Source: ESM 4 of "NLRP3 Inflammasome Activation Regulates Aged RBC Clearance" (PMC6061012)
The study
The authors culture human monocytic leukemia THP-1 cells, treat them with PMA for 48 h, and add human red blood cells (RBCs) prepared in different ways. They test how the THP-1 cells handle the RBCs and whether an inflammatory response (the NLRP3 inflammasome) is involved.

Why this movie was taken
It is one of three live recordings, made with untreated RBCs, RBCs coated with IgG anti-D antibody, or RBCs from a donor with suspected Rhnull/Rhmod blood (a rare type lacking Rh antigens). The file has no descriptive caption; from file order this is probably the Rhnull/Rhmod sample, but that is unsure. RBCs were added to a dish of THP-1 cells and photographed on a DeltaVision system at 37 °C, 5% CO2, for a stated 30 min. The image is greyscale with no fluorescent marker described, in a single square panel on a black background. The printed clock runs from about 7 s to about 22.5 min over 16 frames, so about 90 s apart on average. Scale bar 10 µm.

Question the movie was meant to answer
Do the THP-1 cells interact with or take up the added RBCs, and does the appearance of either cell type change over time?

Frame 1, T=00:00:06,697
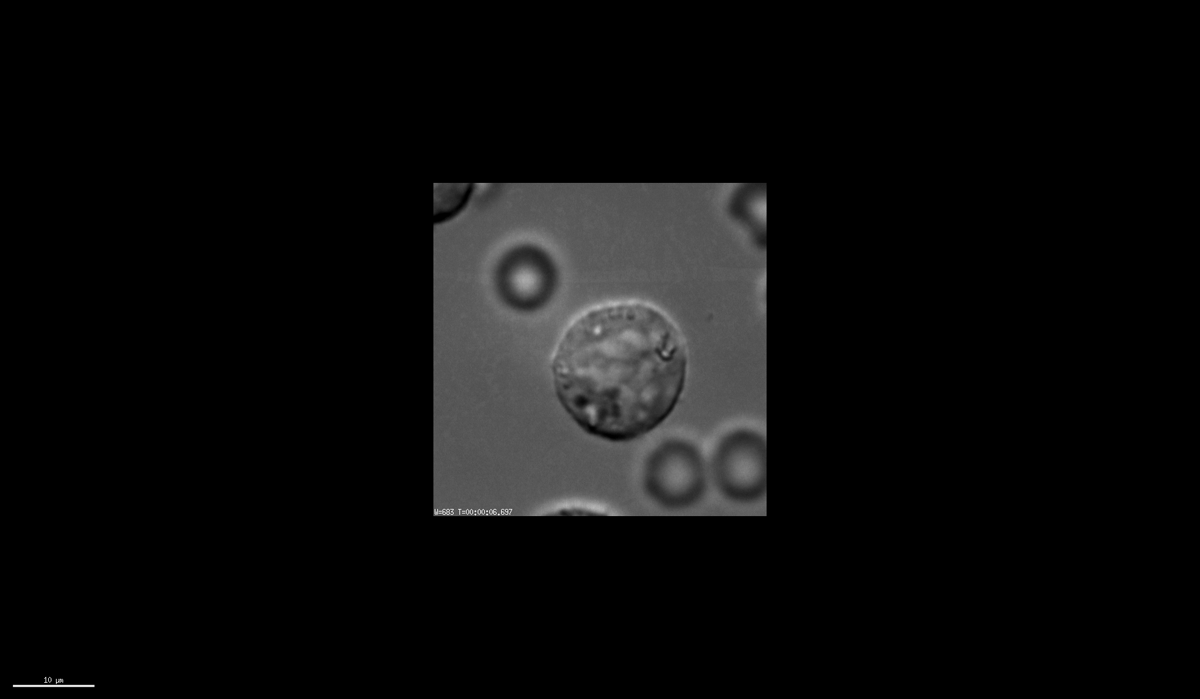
A PMA-treated THP-1 cell, a monocyte line pushed toward a macrophage-like state, sits among human RBCs it could potentially engulf. Macrophages recognise RBCs through Fcγ receptors when IgG coats them, or through exposed phosphatidylserine on damaged cells, while RBC CD47 restrains uptake by engaging SIRPα. If these are Rhnull/Rhmod cells, as file order suggests, the test is interesting: CD47 sits within the Rh subcomplex (PMC5440412), and Rhnull blood often contains stomatocytes and osmotically fragile cells (PMC6305262), so the "don't eat me" signal might be weakened without any antibody. Engulfment would require contact, then either an actin-driven cup, which closes in 2–3 min under Fcγ receptors in mouse macrophages, or cup-free sinking of the RBC, described for complement receptor 3 (PMC7948798).

At about 7 s none of this has begun. The THP-1 cell is roughly 16 µm across and nearly round, with no spread lamella or phagocytic cup, so it is probably only weakly spread on the dish. Its cytoplasm is granular, with dark and refractile inclusions that are probably vesicles or granules; their identity cannot be read without a marker. The nearest RBCs, about 7–8 µm wide, lie a few micrometres away with smooth outlines and pale centres. Those centres fit a biconcave disc, but the RBCs are out of focus, so their shape cannot tell us whether they are stomatocytes.

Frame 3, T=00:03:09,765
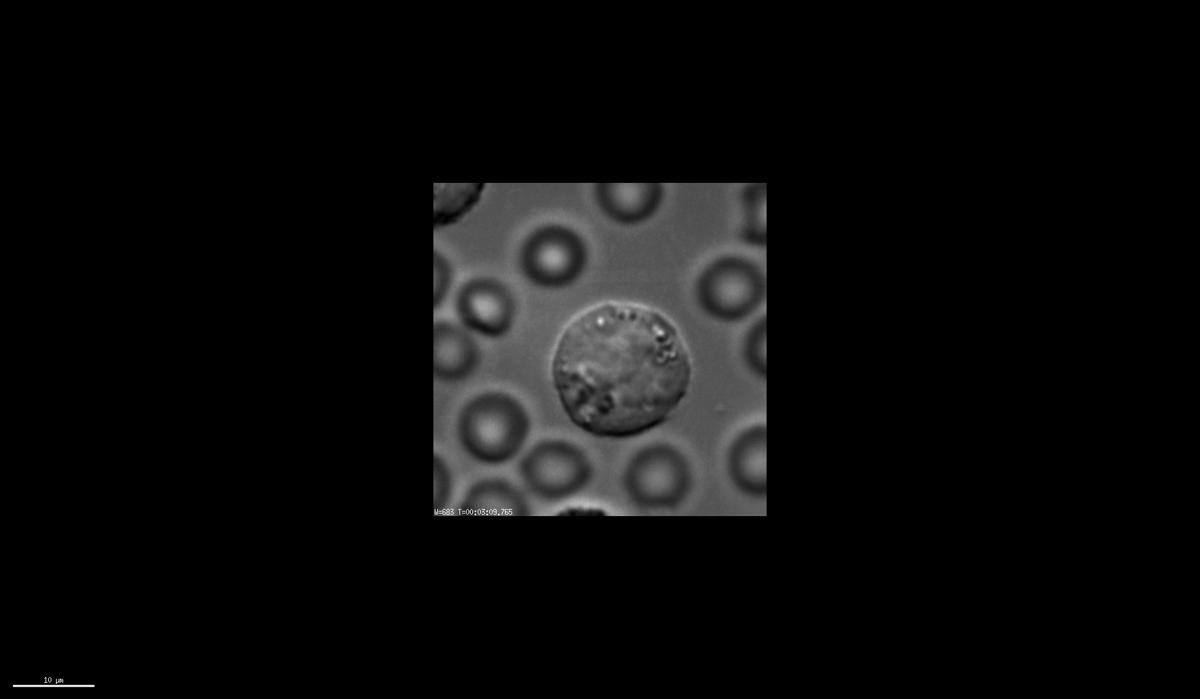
The RBCs are still sinking onto the dish, so the THP-1 cell is gaining potential targets without yet engaging one. Their number in view rises from about five to more than a dozen within three minutes, and they shift between frames, as expected for loose cells carried by gravity and residual flow rather than drawn in by the phagocyte. One RBC, seen nearly edge-on midway, is clearly flattened, which supports a disc-like body and argues against a spherocyte, though a stomatocyte remains possible.

The THP-1 cell keeps its size and rounded shape. Its closest RBC stays about 1–2 µm from the visible margin, and no cup or protrusion reaches toward it. Inside, the refractile inclusions near one edge rearrange into several small bodies, while the dark cluster at the opposite side largely persists. This is probably ordinary vesicle transport, although slight cell rotation or focus change could contribute. Lack of uptake says little about recognition until the cells touch.

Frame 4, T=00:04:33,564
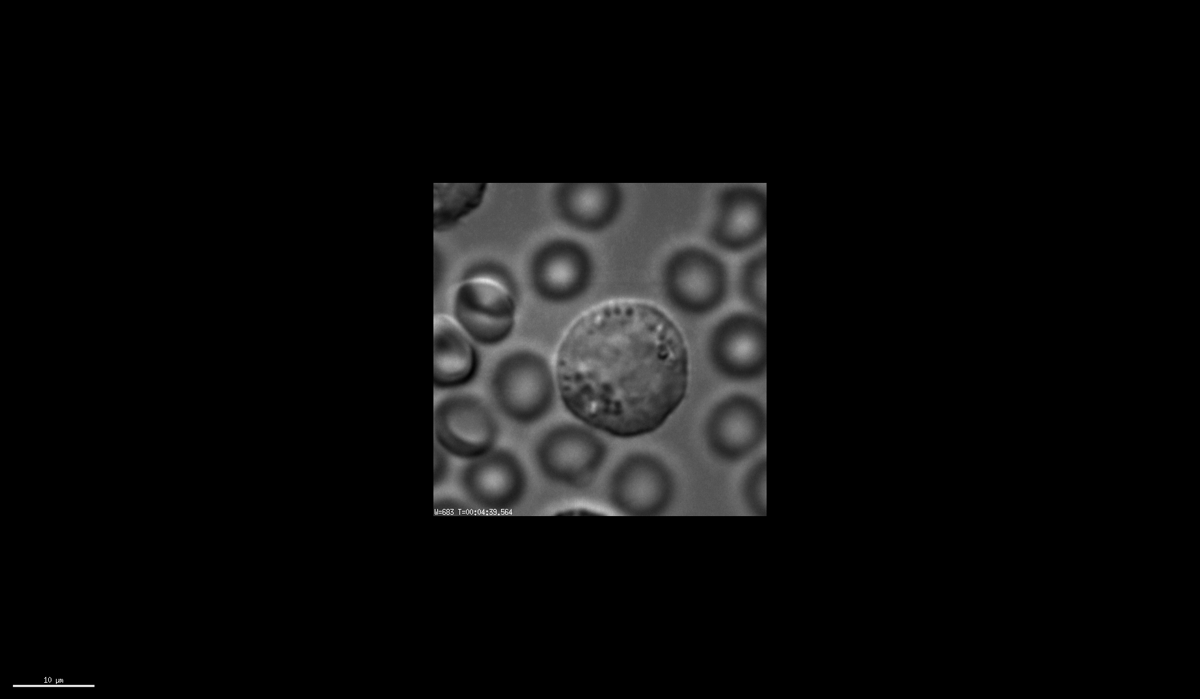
The THP-1 cell now has RBCs within reach of its surface, so the question shifts from delivery to recognition. Two RBCs on the side nearest the dark vesicle cluster have drifted until their edges almost meet its membrane, with a gap of under about 1 µm. They are blurred while the THP-1 cell is sharp, so they may lie at another height and not truly touch. Neighbouring RBCs also move, so passive drift is the simplest cause.

The THP-1 cell shows no cup or pseudopod around either one. Its margin is slightly flatter beside the lower RBC and more angular along the lower edge, probably minor cortical change. At this early stage that cannot separate weak "eat me" signals from CD47 restraint.

The inclusions now resolve as discrete dark, round bodies near the cell edge, consistent with vesicles or lipid droplets; a small focus change may explain some of the switch from refractile to dark. Farther off, tilted RBCs overlap, still settling.

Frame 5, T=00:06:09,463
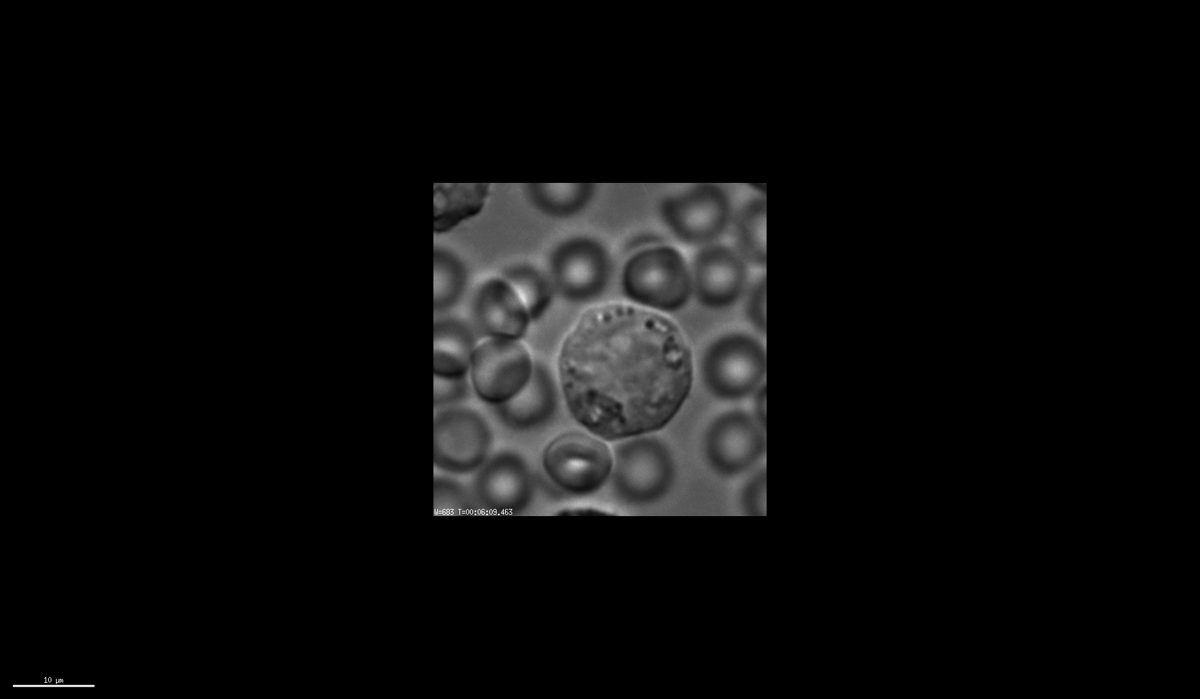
The THP-1 cell now has RBCs sitting at its own height right against its membrane, so contact is plausible for the first time. About 90 s after the previous frame, one RBC on the upper flank and one below the dark vesicle cluster are as sharply focused as the phagocyte. The upper RBC's near side looks flattened along the THP-1 margin, which could mean adhesion or simply crowding.

The THP-1 outline has become more polygonal, with straight facets facing these RBCs. This suggests local cortical remodelling or passive pressing, but no cup rises around either RBC and the cell stays about 16 µm wide.

The lower RBC shows a slit-like pale centre. This fits a stomatocyte, as expected in Rhnull blood, but a tilted disc can look the same.

Inside, the row of small dark bodies at the upper edge persists, arguing against whole-cell rotation, while the two larger clusters rearrange, probably through vesicle movement. Neither cluster is large enough to be an engulfed whole RBC.

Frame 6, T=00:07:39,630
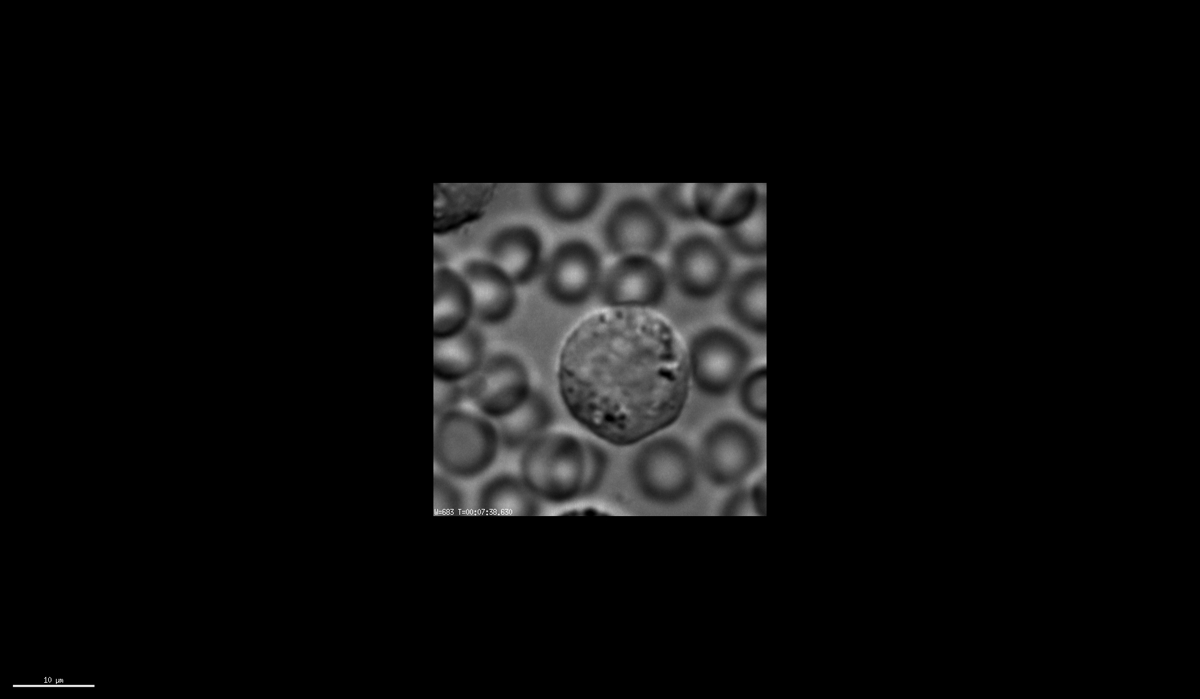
RBCs are meeting the THP-1 surface, but contact has not progressed to uptake. An RBC now abuts the upper margin with its near side cut off flat where the two cells meet. It may be the earlier flank RBC after sliding about 3 µm, or a replacement. The flat interface suits pressing or weak adhesion, though partial overlap at different heights could also produce it. Another RBC has moved almost against the right margin.

The sharply focused RBC with the slit-like centre below is no longer identifiable; blurred, overlapping RBCs lie near its former place. It apparently was not held firmly, and most visible RBCs have round pale centres, so one slit was weak evidence for stomatocytosis.

The THP-1 cell stays about 16 µm wide, with no cup, but its lower edge draws into a blunt corner, probably through cortical reshaping. Its lower inclusions look more scattered and those at the right flank become strikingly dark, consistent with vesicle movement plus some focus change, not a newly engulfed RBC.

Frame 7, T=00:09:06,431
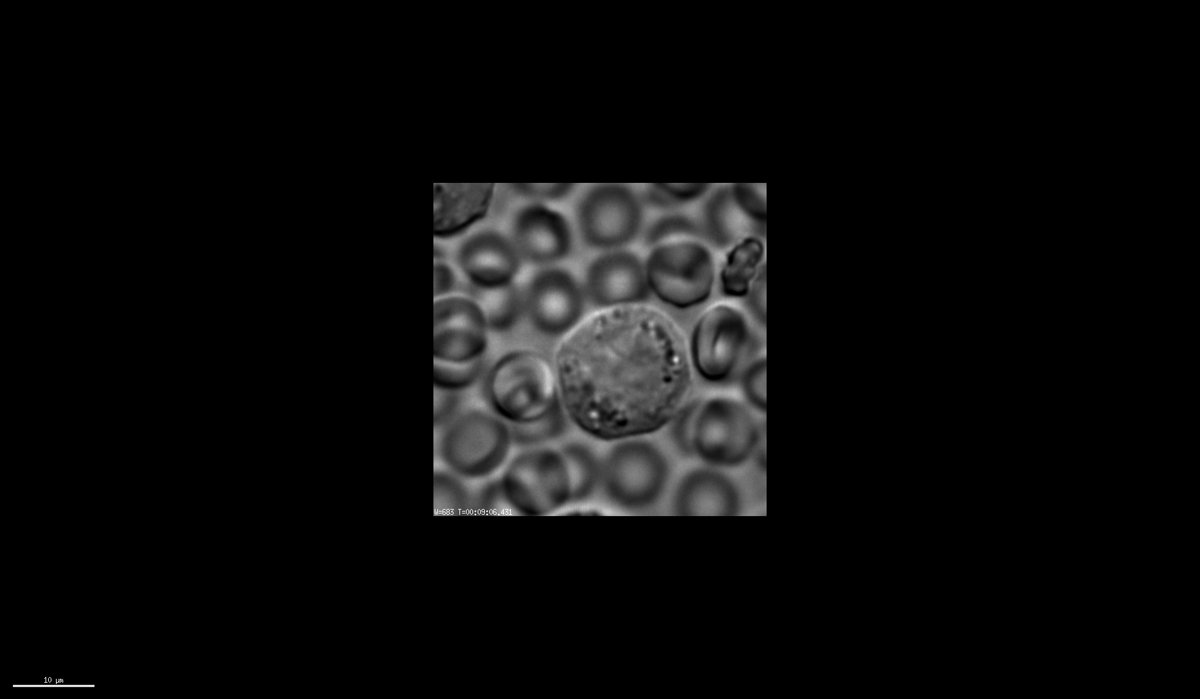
The RBCs keep jostling against the THP-1 cell without being captured. The upper RBC still abuts the margin, but it is blurrier and its flat interface is less distinct. This favours pressing or overlap over firm adhesion. Sharply focused RBCs now lie beside the left and right margins with gaps well under 1 µm. The right one looks oval and folded, so the earlier neighbour has either tipped or been replaced. No cup or pseudopod surrounds any of them.

The THP-1 cell remains about 16 µm wide, but its blunt lower corner has broadened into a straight facet and its upper-left side has flattened, probably through modest cortical remodelling. Its dark bodies now form a peripheral arc around a smoother centre, possibly the nucleus, consistent with vesicle rearrangement plus some focus change.

Several RBCs show folded or slit-like centres, compatible with stomatocytes or tilted discs. A knobbly body about 8 µm long but only 4–5 µm wide has entered nearby. That length matches an RBC, so it is more likely a crenated RBC seen edge-on than a fragment, which would make it the first clearly crenated cell here. It arrives already knobbed and does not touch the phagocyte, so THP-1 contact did not visibly cause its shape.

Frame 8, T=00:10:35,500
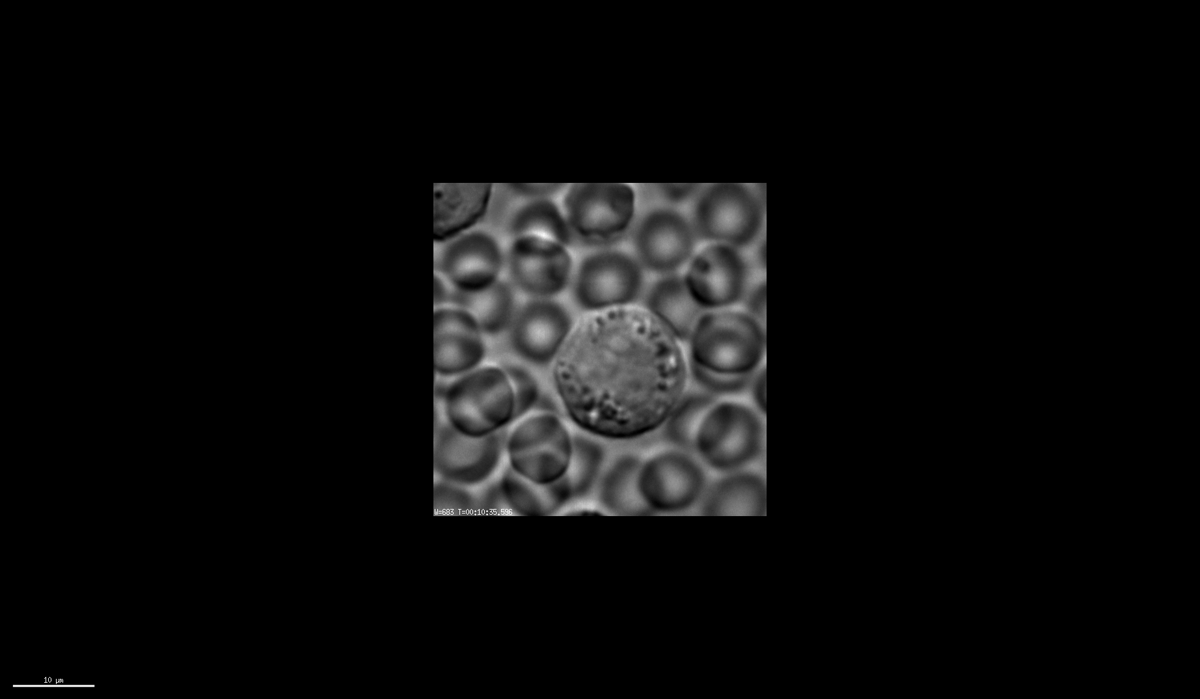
The THP-1 cell still tolerates its RBC neighbours without engulfing any, and most contacts turn over within 90 s. The RBCs that lay close beside its left and right margins have moved away or been replaced, so neither was firmly tethered. The upper RBC is the exception: it, or a replacement, still abuts the margin with a flattened near side. That could be weak adhesion, but RBCs are now packed around the phagocyte and crowding could hold it there. A blurred RBC also meets or overlaps the upper-right margin, yet no cup rises around it.

The straight lower facet has rounded out while the upper-right edge has straightened beside that RBC. Such reversible changes suit a soft cortex yielding to neighbours or minor actin remodelling, not sustained phagocytic protrusion. The dark bodies keep their peripheral arc, so the vesicles or droplets mainly shuffle locally, and no RBC-sized inclusion appears. The knobbly body is gone from its former place without having visibly reached the THP-1 cell.

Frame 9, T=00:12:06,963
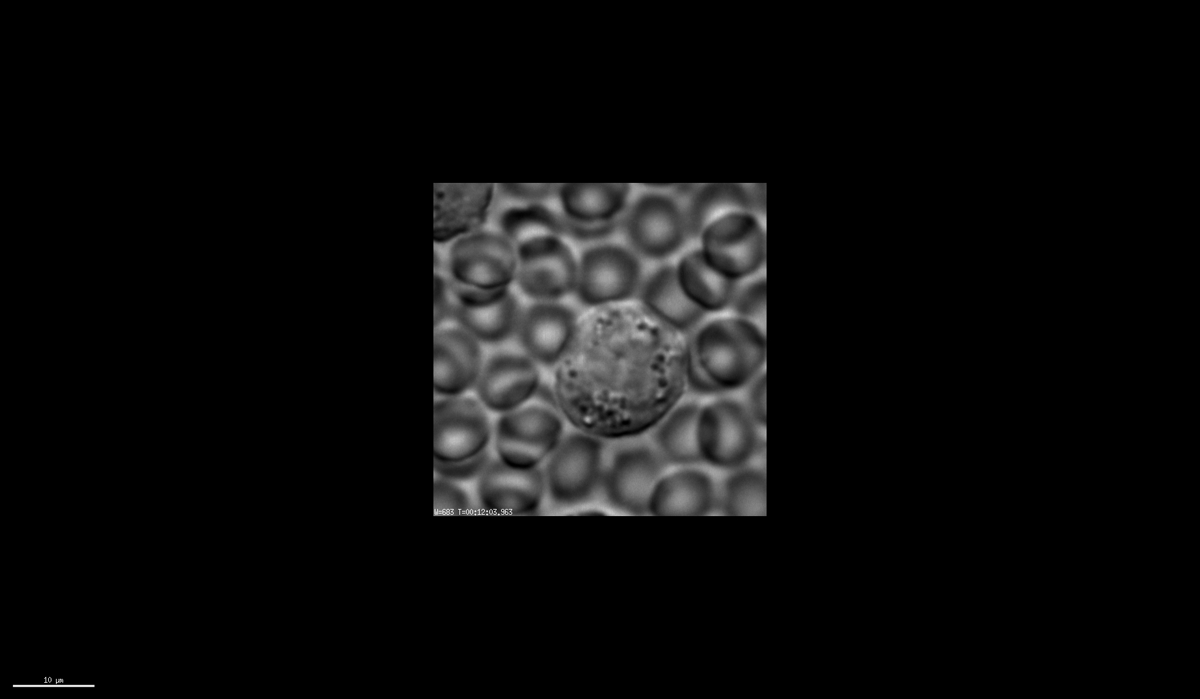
The RBCs have settled into a packed layer around the THP-1 cell, making contact more persistent but still without uptake. The blurred RBCs at its upper, upper-left and upper-right margins stay almost in place, while sharply focused RBCs lying over this layer shift or are replaced. This refines my earlier reading: the turnover is mostly among loose overlying RBCs, not those settled beside the phagocyte.

The upper-right RBC now has a straight interface with the THP-1 margin, and the upper-left one tapers toward its neighbours. RBCs away from the phagocyte are also becoming angular, so deformable cells pressing together explain this better than specific adhesion. The THP-1 margin beside the upper-left RBC is less distinct, perhaps from overlap or slight ruffling, but no cup encloses it.

The THP-1 cell remains about 16 µm wide. Its right-flank dark bodies sit slightly farther inward and the lower cluster is more compact, probably local vesicle or droplet movement plus some focus change; no RBC-sized inclusion appears.

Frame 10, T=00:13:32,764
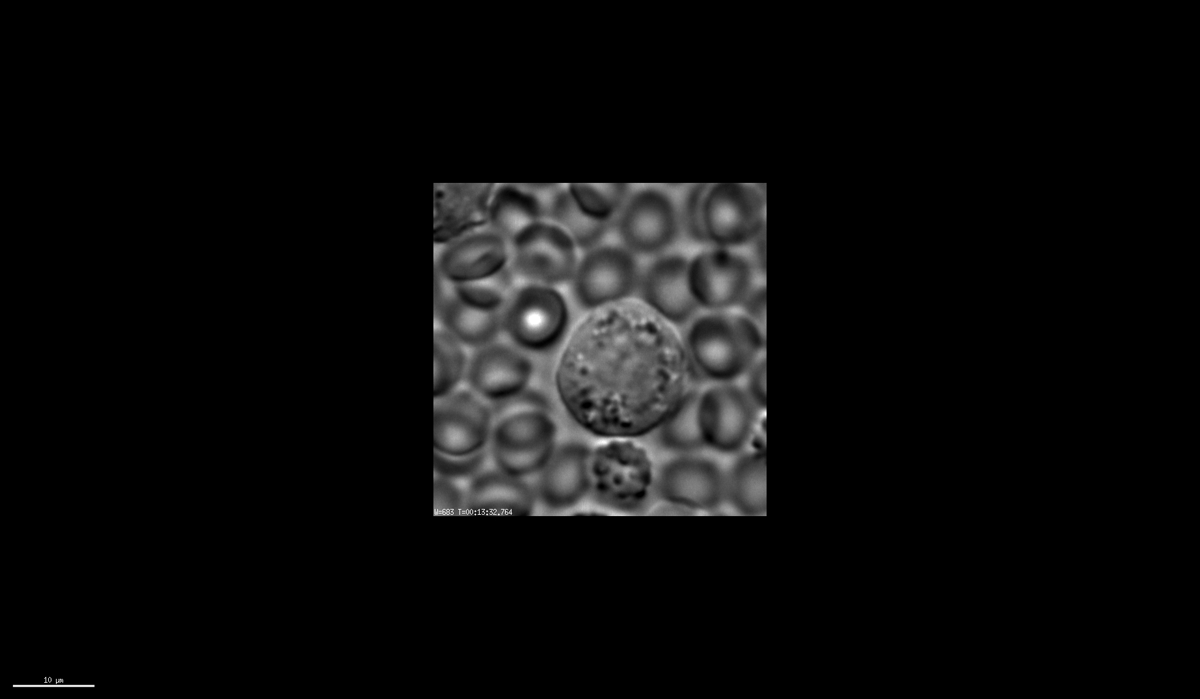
A crenated RBC, probably an echinocyte, has come to lie beside the THP-1 cell near its lower vesicle cluster, placing an abnormal potential target within about 0.5 µm of its margin. The RBC is about 7 µm wide, sharply focused and studded with knobs, and a second one is entering at the right edge. It may have drifted in or crenated in place from the blurred disc seen there earlier; 90 s sampling cannot decide. Known causes include ATP loss, raised pH and closeness to glass (PMC6474605), so crenation need not reflect Rh status or THP-1 attack. An RBC lying over the layer, about 5 µm clear of the phagocyte's upper-right side, also carries one compact dark spot at its rim, perhaps a first knob.

The THP-1 membrane flattens slightly facing the echinocyte, yet the gap remains and no cup forms. The upper-left RBC has moved about 2 µm away or been replaced, leaving a smooth THP-1 margin without a visible tether. This corrects my view that the settled neighbours persist: only the upper and upper-right ones clearly do. The THP-1 vesicles or droplets keep their peripheral arrangement, with no RBC-sized inclusion.

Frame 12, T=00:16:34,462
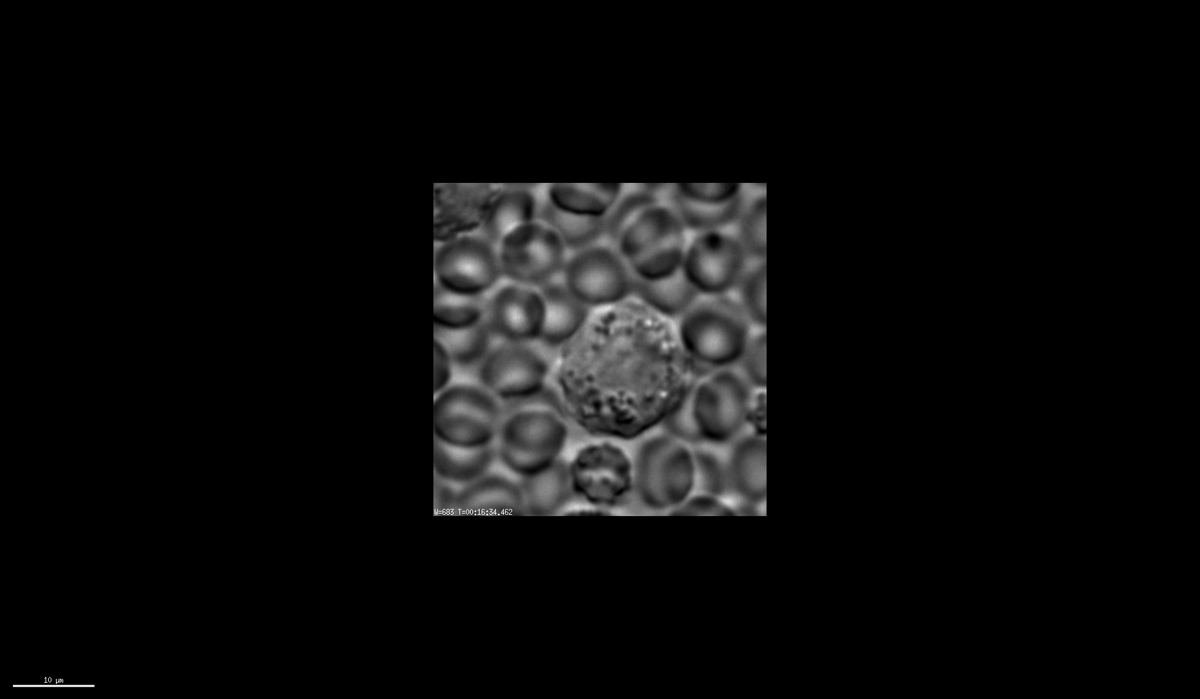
The THP-1 cell is probably remodelling its actin cortex: over these three minutes its smooth outline becomes progressively angular, with short corners and an uneven, ruffle-like margin. A pale point at its left margin approaches an RBC whose gap has narrowed from about 3 to 1 µm, partly because the RBC itself shifted. This could be a small membrane protrusion or the start of spreading, but a focal plane nearer the cell's base could also reveal such an edge. No cup closes around any neighbour.

The echinocyte slides about 2.5 µm sideways and its gap from the phagocyte widens slightly, so it was not tethered despite its abnormal shape. Its changed knob pattern suggests rolling or further shape change, not clear recovery. The overlying RBC beyond the upper-right side keeps its single dark rim spot in every frame and the spot becomes more distinct, so it is probably a true early knob rather than a chance fold. The isolated upper-left RBC gives way to an overlapping pair, one abutting the margin, supporting crowding as the cause of contact. The THP-1 vesicles or droplets shuffle but stay largely peripheral, with no RBC-sized inclusion.

